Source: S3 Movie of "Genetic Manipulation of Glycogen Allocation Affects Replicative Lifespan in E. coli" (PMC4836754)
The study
The authors follow single E. coli cells over successive divisions and ask whether changing carbohydrate storage affects growth and division as a cell's older pole ages. Each rod has one pole made at the last division and one older pole; the age of the older pole, in divisions, defines the age of the cell.

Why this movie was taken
The csrA mutant (a partial loss-of-function transposon insertion in the carbon storage regulator gene) is known to make more glycogen. These mutant cells carry a plasmid with IPTG-inducible GlgA-GFP (green), a fusion of glycogen synthase to GFP, used to show where glycogen is. A companion movie shows wild type. Cells grow in LB at 30°C in narrow microfluidic channels (about 1.2 µm wide), seven in view, with the bottom at the lower edge. The green signal is overlaid on a grey transmitted-light image. Pole ages are unknown at the start. One frame per 10 min, clock 00:00:00 to 15:00:00 (hh:mm:ss). Scale bar 3 µm.

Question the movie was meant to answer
Where in the cells is the GlgA-GFP signal, and how do the signal and the cells' growth and division behave over time?

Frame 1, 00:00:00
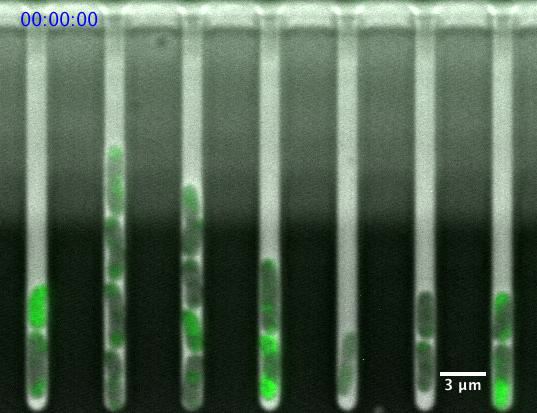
Each channel holds a file of *E. coli* rods fed by LB diffusing in from the open end. A rod elongates along its sides and divides at mid-cell, so each daughter inherits one old pole and one new one. The cell at the closed end keeps its inner pole through successive divisions while its descendants are pushed outward, so that pole can be followed as it ages. GlgA builds glycogen by adding glucose from ADP-glucose to growing chains. CsrA normally represses the glycogen synthesis genes after transcription, so this mutant overproduces the polymer. GlgA-GFP marks where synthase sits, presumably on glycogen, although fusion-protein aggregates could also collect at poles.

At the start the population is sparse and strikingly uneven: channels hold one to five cells, mostly around 3–4 µm long. Some cells carry strong polar deposits, as at the closed-end poles in the fourth and seventh channels; the outer cell of the first channel and, less brightly, the second cell of the third are filled with signal, while cells in the fifth and sixth are faint and nearly diffuse. Such differences could reflect unequal glycogen inheritance, plasmid copy number or induction. One frame cannot show growth or pole age; the test is whether deposits stay with old poles and whether their carriers slow down.

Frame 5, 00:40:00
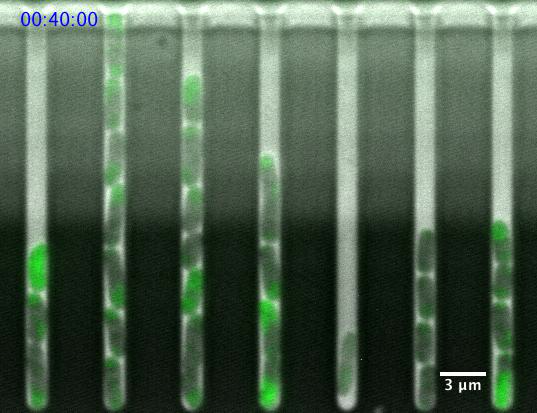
The growing cells lengthen and divide, while large GlgA-GFP deposits stay where they are and pass whole to one daughter. In the seventh channel the closed-end cell divides, and its bright deposit stays with the inner daughter. In the fourth, the closed-end cell stretches from about 4 to 7 µm without yet dividing, keeping a deposit at each pole around a dimmer middle. A bulky mass, perhaps excluded by the nucleoid, would behave this way, whether glycogen-bound or aggregated fusion protein.

Load and growth do not match simply. The two cells filled with signal, outermost in the first channel and second from the closed end in the third, barely lengthen and are only pushed outward as neighbours divide. Polar deposits do not stop growth over this interval. The faint cell in the fifth channel is also inert, so its arrest needs another cause, while the faint pair in the sixth becomes four. The second channel's file has reached the open end.

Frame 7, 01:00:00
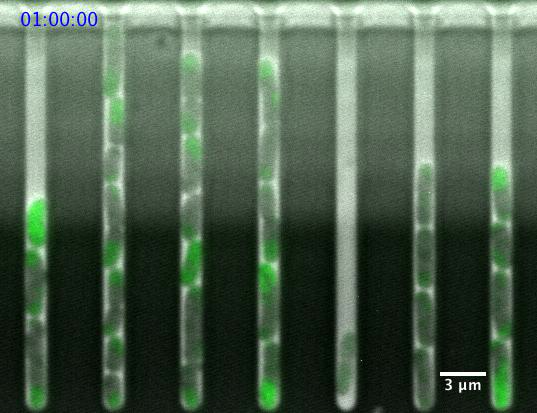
Growth and division now sort deposits by pole, because the new poles form at the septum, away from the existing masses. In the fourth channel the long closed-end cell has divided, leaving each daughter with GlgA-GFP at its older pole and little at its new one. The closed-end cell in the second channel divides the same way, with weaker signal. This supports inert, bulky deposits that stay in the old poles, but still does not tell glycogen-bound synthase from aggregated fusion.

Carrying such deposits has no clear cost yet: the fourth file lengthens by about 40% in 20 min, much like the faint sixth. The bright closed-end cell in the seventh also elongates. The third channel's closed-end cell divides unequally, leaving a shorter inner daughter despite only modest polar signal.

The two signal-filled cells and the faint cell in the fifth channel remain inert. The third file has pushed its outermost cell out of the channel.

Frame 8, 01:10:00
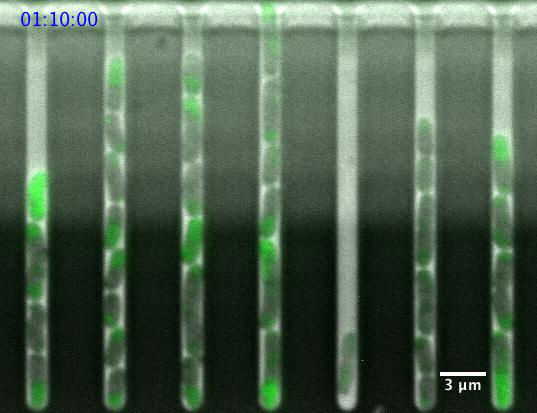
Division is now separating deposit-carrying daughters from nearly clear ones. In the first channel the closed-end cell has grown to nearly 6 µm and split. Its GlgA-GFP mass stays at the closed-end pole, so the outer daughter starts almost without it. Two cells midway along the second file also divide, one leaving its main deposit at the inner daughter's old pole. Retention probably needs no active anchor: a bulky mass that diffuses little and is kept out of the nucleoid would stay at its pole while septa form elsewhere.

Growth still does not track polar load. The heavily loaded closed-end cells in the fourth and seventh channels each lengthen about 13%, and the faint sixth file about 18% as its closed-end and outermost cells divide. That small gap, close to measurement error, gives no clear sign of a cost.

The signal-filled cells in the first and third channels and the faint fifth-channel cell again barely lengthen, so they are probably dormant or damaged.

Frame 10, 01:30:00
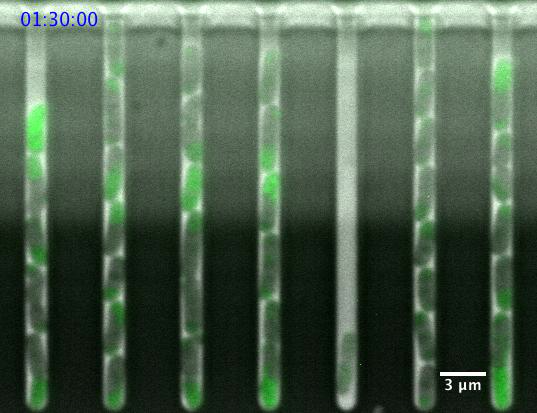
The cells keep growing exponentially around deposits that stay at their poles, and sister cells now offer a direct test of cost. In the first channel, the daughter that kept the GlgA-GFP mass at the closed end and its nearly clear sister both lengthen by about a third, from roughly 3.5 to 4.6–4.9 µm. Load does not explain differences between files either: the heavily loaded closed-end cell in the fourth channel gains about 40%, the one in the seventh about 27%, and the faint sixth file about 35%. Any cost of a deposit is therefore too small to see within one cycle, though it could still accumulate with pole age.

Division again leaves existing masses behind. The fourth channel's second cell splits, its bright deposit staying at the outer daughter's old pole. Two faint cells in the sixth also divide. The third channel's second cell reaches nearly 8 µm undivided, so division timing varies even with modest signal.

The signal-filled cells and the fifth-channel cell remain inert. The second and third files lose deposit-bearing outer cells through the open end.

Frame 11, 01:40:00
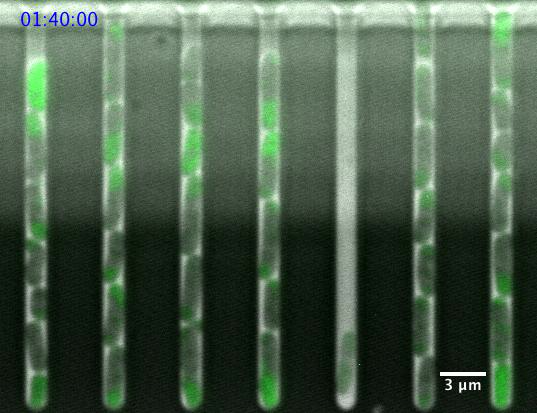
The deposits stay whole through another round of division, and their carriers keep pace. In the first channel, the GlgA-GFP-loaded closed-end cell and its nearly clear sister have both divided within the same 10 min, so one full cycle shows no division delay from the load. The closed-end cell in the fourth channel has also divided, as apparently has the one in the seventh, each leaving the main mass with the inner daughter. Loaded and faint files alike lengthen by about 16–19%, roughly a 45 min doubling.

These septa are off-centre. The inner daughter is shorter in the first and seventh channels (about 2.4 and 3 µm), so the deposit fills much of it, but longer in the fourth. A polar mass might displace the nucleoid and shift the division site, although the inconsistent direction argues against a simple rule.

The third channel's long second cell finally splits near its middle, so its division was delayed rather than blocked. The signal-filled cells and the fifth-channel cell remain inert.

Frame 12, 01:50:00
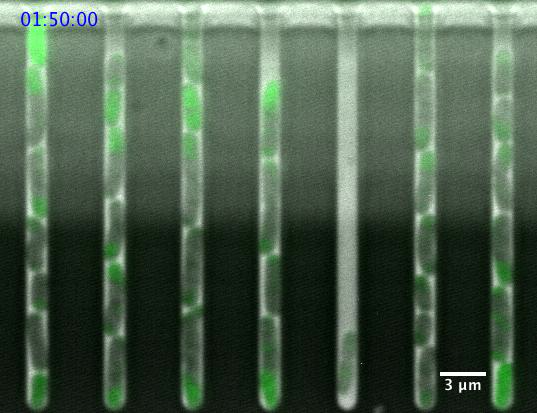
The heavily loaded cells at the closed ends of the first and seventh channels now fall behind their sisters, the first hint that retaining a GlgA-GFP mass may carry a cost. Each stays close to its length after division (about 2.4 and 3.1 µm), while its outer sister gains about 10% and 19%, respectively. In both, the deposit fills most of a short cell, probably leaving little working cytoplasm to drive growth. The loaded closed-end cell in the fourth channel still gains about 16%, with a long clear region beyond its deposit, so the share of the cell occupied may matter more than the presence of a mass. One 10 min step at this resolution cannot exclude a brief lag after division.

In the sixth channel the second cell divides near its middle, leaving weak signal at the daughters' older poles. The signal-filled cells are carried outward by growing neighbours, the first channel's reaching the open end. The fifth-channel cell remains inert.

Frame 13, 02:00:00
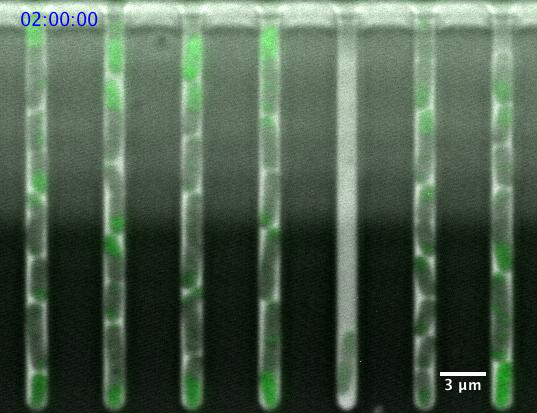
The loaded closed-end cells in the first and seventh channels have now stalled for a second interval, which makes a brief lag after division less likely. They stay near 2.4 and 3.1 µm, while their sisters lengthen by another 17–19%. With the GlgA-GFP mass filling most of each cell, the growing machinery is probably crowded out or poorly inherited, though older-pole damage could slow growth as well. The closed-end cell in the fourth channel, with its long clear region, again gains about 16%, reaching 7 µm undivided. This fits share of the cell occupied better than presence of a mass.

The third channel's closed-end cell divides off-centre, leaving its deposit in the shorter inner daughter (about 3.4 versus 4.2 µm), a new test of this idea. The sixth's faint closed-end cell also divides, but its inner daughter is slightly longer. Cells farther out in the third, fourth and seventh files divide with existing deposits left at old poles.

The first channel's signal-filled cell has been pushed out; the third's and the faint fifth-channel cell remain inert.

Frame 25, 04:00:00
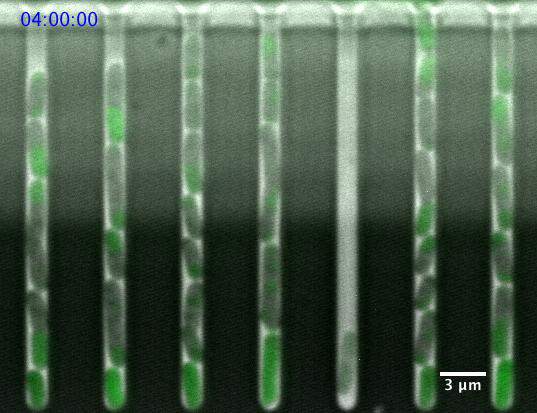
The cells at the closed end are turning into GlgA-GFP-filled, nearly non-growing cells, one per live file, while the rest of each file keeps dividing. In the first and seventh channels they remain near 2.5 and 3.3 µm after two hours, so this is lasting arrest or near-arrest, not a post-division lag. Elsewhere a division makes the filled cell: the third's closed-end cell divides by 02:40 and its inner daughter stays at about 3 µm, the second's likewise ends short and filled, and even the once-faint sixth leaves a filled cell of about 2.6 µm by 04:00. The fourth's loaded cell keeps growing and dividing meanwhile, at 02:10, after reaching about 11 µm at 03:20, and near 04:00, doubling in about 50 min as its signal broadens from 2 to nearly 4 µm. Its last septum falls just beyond the signal and leaves a filled cell of about 4.8 µm.

Deposits also form anew. In the first and seventh, the cell next to the stalled one accumulates signal at its inner pole, initially nearly clear, as that pole ages; it still grows. Accumulation therefore tracks old poles, and slowing follows once the mass fills the cell. Causation remains open, since a slowing cell also dilutes induced fusion less.

The third channel's outer signal-filled cell has been expelled; the fifth-channel cell is unchanged.

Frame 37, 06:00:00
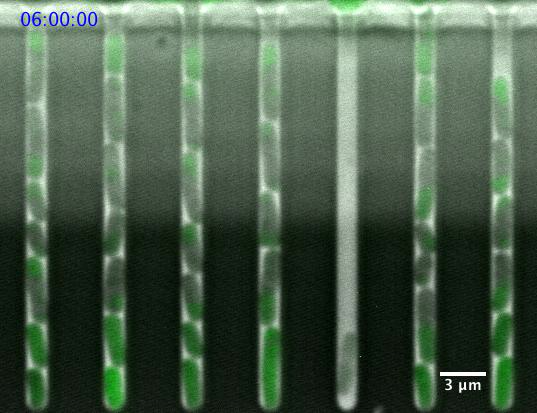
The slow, GlgA-GFP-filled state now arises a second time in most live files, as the cell next to each stalled one becomes filled in turn. In the first channel this second cell is filled at about 2.8 µm by 04:20 and scarcely lengthens through 06:00. Its inner pole was made at the 01:40 division, so a new pole took under three hours to reach this state, only a few divisions if the 45 min doubling held. The second, third and seventh channels likewise gain short, filled second cells. In the fourth and sixth, signal is building at the second cell's inner pole, as it is in the seventh's third cell.

The original closed-end cells remain nearly arrested; the fourth's gains only about 0.4 µm in two hours. The second's brightens without dividing, suggesting continued protein synthesis without dilution by growth. Poor nutrition at the closed end could contribute, but cells just beyond keep dividing, and the inert filled cells seen earlier near channel mouths argue against it as the sole cause. The fifth-channel cell is unchanged.

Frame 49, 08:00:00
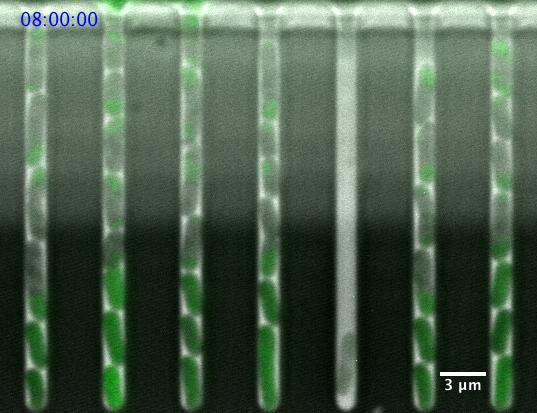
The filled, slow-growing state keeps arising one cell at a time outward from the closed end. In the fourth and sixth channels, the second cell divided soon after 06:00, leaving a deposit-rich inner daughter that has stayed near 2.8 µm for well over an hour. In the third and seventh, and apparently the second, the third cell is now largely filled; the first channel's third cell is still long, with GlgA-GFP only at its inner pole. The repeated order is polar deposit, division into a short deposit-rich inner daughter, then little growth, so retention of a mass in a small cell probably drives the stall.

Closed-end position probably retains these cells rather than creating them: mid-file in the first channel, a short, filled cell about 2.3 µm long appears by 07:00 and is swept out by 08:00 as its inner neighbours grow. Farther out, division continues, with deposits often facing each other where neighbouring old poles meet. The earlier stalled cells barely lengthen, and the fifth-channel cell is unchanged.

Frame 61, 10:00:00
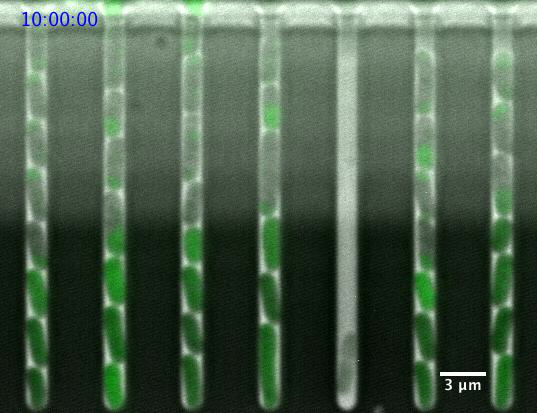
Each growing file gives up one more cell, or nearly so, to the GlgA-GFP-filled state. In the first, sixth and seventh channels, the innermost growing cell divides off-centre between about 08:50 and 09:10. Its deposit stays in a short inner daughter of roughly 2–3 µm that lengthens only slightly afterwards. The third takes an extra cycle: its inner daughter, born near 09:10 at about 2.7 µm and more than half occupied by the deposit, still grows to 4.8 µm in 40 min. Only the next division, at about 10:00, leaves a filled inner cell of about 2.5 µm. A large deposit in a short cell is therefore not enough to stop growth while a clear outer part remains. The fourth channel's equivalent divides just before 10:00, into a filled inner cell of about 3.6 µm and a mostly clear outer one, so its fate is still open. The second channel's fourth cell is gathering signal at its inner half. The scattered timing argues against a shared trigger.

In the first, sixth and seventh channels, the next cell out already carries a deposit at its inner pole. Pole age and distance from the medium remain partly confounded here.

The sixth channel's newly filled cell outshines its older stalled neighbours, so signal does not simply rise with time in arrest. Stalled stacks lengthen only slightly, outer cells keep dividing, and the fifth-channel cell is essentially unchanged.

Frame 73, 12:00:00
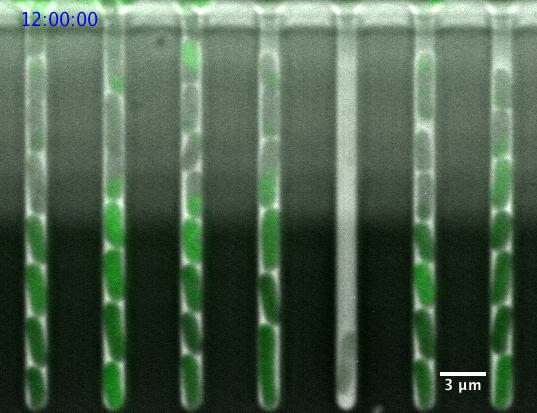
The stalled stack gains about one more GlgA-GFP-filled cell in the first, second, sixth and seventh channels, and no previously stalled cell divides again. Filling takes two divisions in the first, second and sixth. At about 10:30–10:40 the innermost growing cell leaves its deposit in a short inner daughter of 2.8–3.4 µm, about half to 60% occupied. That daughter still grows almost normally, doubling in roughly 50–60 min as its clear part lengthens. Its own division, by about 11:20 in the second and sixth and 11:50 in the first, falls near the edge of the mass and leaves a filled inner cell of about 2.5–3 µm. In the second, signal remains at the facing pole of the outer daughter, so the septum probably cut through the edge of a broad mass; such deposits need not always pass whole.

The newest filled cells only creep: the third channel's fourth cell goes from about 2.5 to 2.9 µm, and the fourth channel's recently born cell gains about 0.6 µm in two hours without dividing. Growth therefore drops sharply at the division that isolates the mass, with slow residual elongation afterwards, probably because the clear, growing part goes to the outer daughter.

Outer cells keep replacing those expelled, and fresh inner-pole deposits in the third, fourth and seventh mark likely successors. The fifth-channel cell is unchanged.

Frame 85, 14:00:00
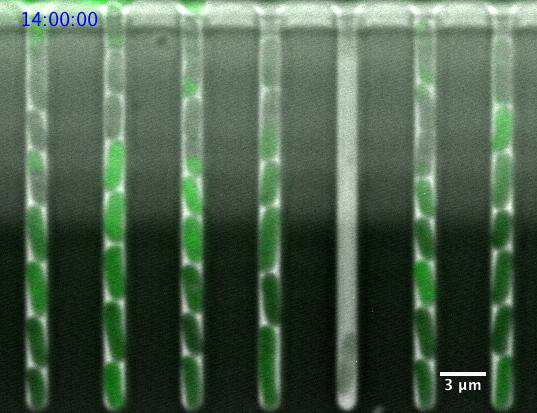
The files keep converting innermost growing cells into GlgA-GFP-filled slow ones, and five of six live stacks gain a member. In the second, third, fourth and sixth channels, division leaves a short, deposit-rich inner daughter. The fourth's stays near 2.8 µm for an hour, while the second's, about 3.1 µm when the septum forms near 13:30, has crept to only about 3.4 µm by 14:00. Their mothers had been lengthening at near-normal pace, so the drop again comes with the division that isolates the mass. The seventh's sixth cell is cut off, filled, at about 2.8 µm near 13:30, roughly 5 µm from the channel mouth, further weakening poor nutrition as sole cause.

The first channel is the informative exception. Its innermost grower has no clear inner-pole deposit. A faint mass lies near mid-cell at 13:40, then at the inner daughter's outer, newer pole after division. That file gains no filled cell, so being next to the stack is not enough; a retained deposit probably matters.

Fresh inner-pole deposits already mark the next cell in the third, fourth and, faintly, sixth channels. Older stalled cells do not divide, and the fifth-channel cell is unchanged.

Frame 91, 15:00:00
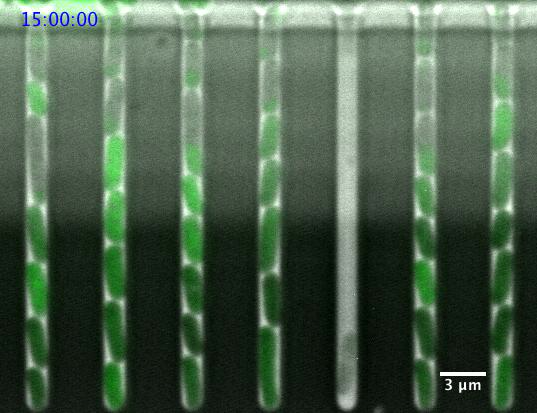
The first channel now separates load from position within one cell. The cell against the stalled stack carries its GlgA-GFP mass at the outer pole and is nearly clear on the side touching the stack. It grows from about 3.5 to 6.5 µm in 40 min, close to the original 45 min doubling, mostly by lengthening its clear part. By 14:50 it divides at the inner edge of the mass, leaving a nearly clear inner cell of about 4.8 µm and a filled outer one of about 2.1 µm. The clear cell reaches about 5.7 µm by 15:00; ten minutes is too short to tell whether the filled one has stalled. Contact with the stack therefore does not stop growth, and neither does a mass confined to one pole. A small daughter filled almost completely remains the better predictor of a stall, although older damage could travel with the mass.

Elsewhere the usual order continues. The fourth channel gains a filled cell of about 2.8 µm. The third's and sixth's inner-pole deposits broaden in cells that show no clear septum beyond the mass yet. New inner-pole deposits follow in the second and seventh channels, and faintly in the first's fast grower.

After 15 h, the stalled cells still do not divide. The movie cannot distinguish glycogen from aggregated fusion, or prove that the mass causes arrest.

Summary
Each *E. coli* rod elongates along its sides and divides near its middle, so existing polar material stays at old poles while septa create clear new ones. GlgA-GFP masses follow this rule, with one late exception. At 00:00 they are unevenly distributed. Through 01:40 most loaded cells grow like faint ones, doubling in roughly 45 min, and the masses generally pass whole to one daughter. From 01:50 to 02:00 the short, loaded closed-end cells of the first and seventh channels stall. By 04:00 every live file ends in a GlgA-GFP-filled, nearly non-growing cell.

The process then repeats outward, adding roughly one cell per file every two hours. Signal builds at the inner pole of the next cell, which keeps growing, doubling in about 50–60 min even when half or more of it is occupied at birth. A division near the edge of the mass then leaves a short, filled inner daughter whose growth drops to slow creeping. By 10:00 stacks hold about three or four such cells, and by 15:00 about four to six, while outer cells keep dividing. The faint fifth-channel cell never grows, so arrest also has other causes.

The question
GlgA-GFP sits mainly at older poles, with weaker signal in the cytoplasm, and eventually fills many retained cells. Growing cells pass deposits to old-pole daughters and keep producing clear ones. Filled cells nearly stop, and once stalled they do not visibly divide again through 15:00. The movie answers the descriptive question clearly: 01:30 shows polar deposits in growing cells, 02:00 the first stalls, and 10:00 and 15:00 the stacks beside clear, growing neighbours.

It answers only partly what this means. Initial pole ages are unknown, later pole age is confounded with channel position, and causation is not shown. The companion legend says GlgA-GFP colocalizes with glycogen, but this movie has no independent glycogen stain. In the wild-type companion, closed-end deposits appear later and reach about one or two loaded cells per channel by 15 h, against four to six here. An unlabelled *csrA* companion also builds static closed-end stacks, so the fusion is probably not needed for arrest.

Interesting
1. Growth stops when a septum isolates the mass, rather than when a deposit appears. Daughters born about half to 60% occupied still doubled, and the fourth channel's loaded closed-end cell reached about 11 µm by 03:10, but almost completely filled daughters stalled from birth. The clear part probably holds the growing machinery; in other *E. coli*, old-pole glycogen pushes the nucleoid toward the new pole and shifts division (PMC12706056). Confidence is moderate; image DNA, ribosomes and FtsZ alongside the deposit.

2. Load and position separated in the first channel. Between 14:00 and 14:40 a cell touching the stack, with its mass at the outer pole, grew from about 3.5 to 6.5 µm, then divided into a nearly clear inner cell and a filled outer one. Touching the stack therefore does not block growth. It is one case, and the filled daughter was followed for only 10 min. Test with GFP alone, catalytically dead GlgA-GFP, a *glgA* deletion and an aggregate marker.

3. Stalled cells kept their shape and visible signal for up to 13 h without visible lysis. They may be dormant rather than dead, but confidence is low. Test with propidium iodide, a membrane-potential dye, and IPTG washout to see whether any regrow.

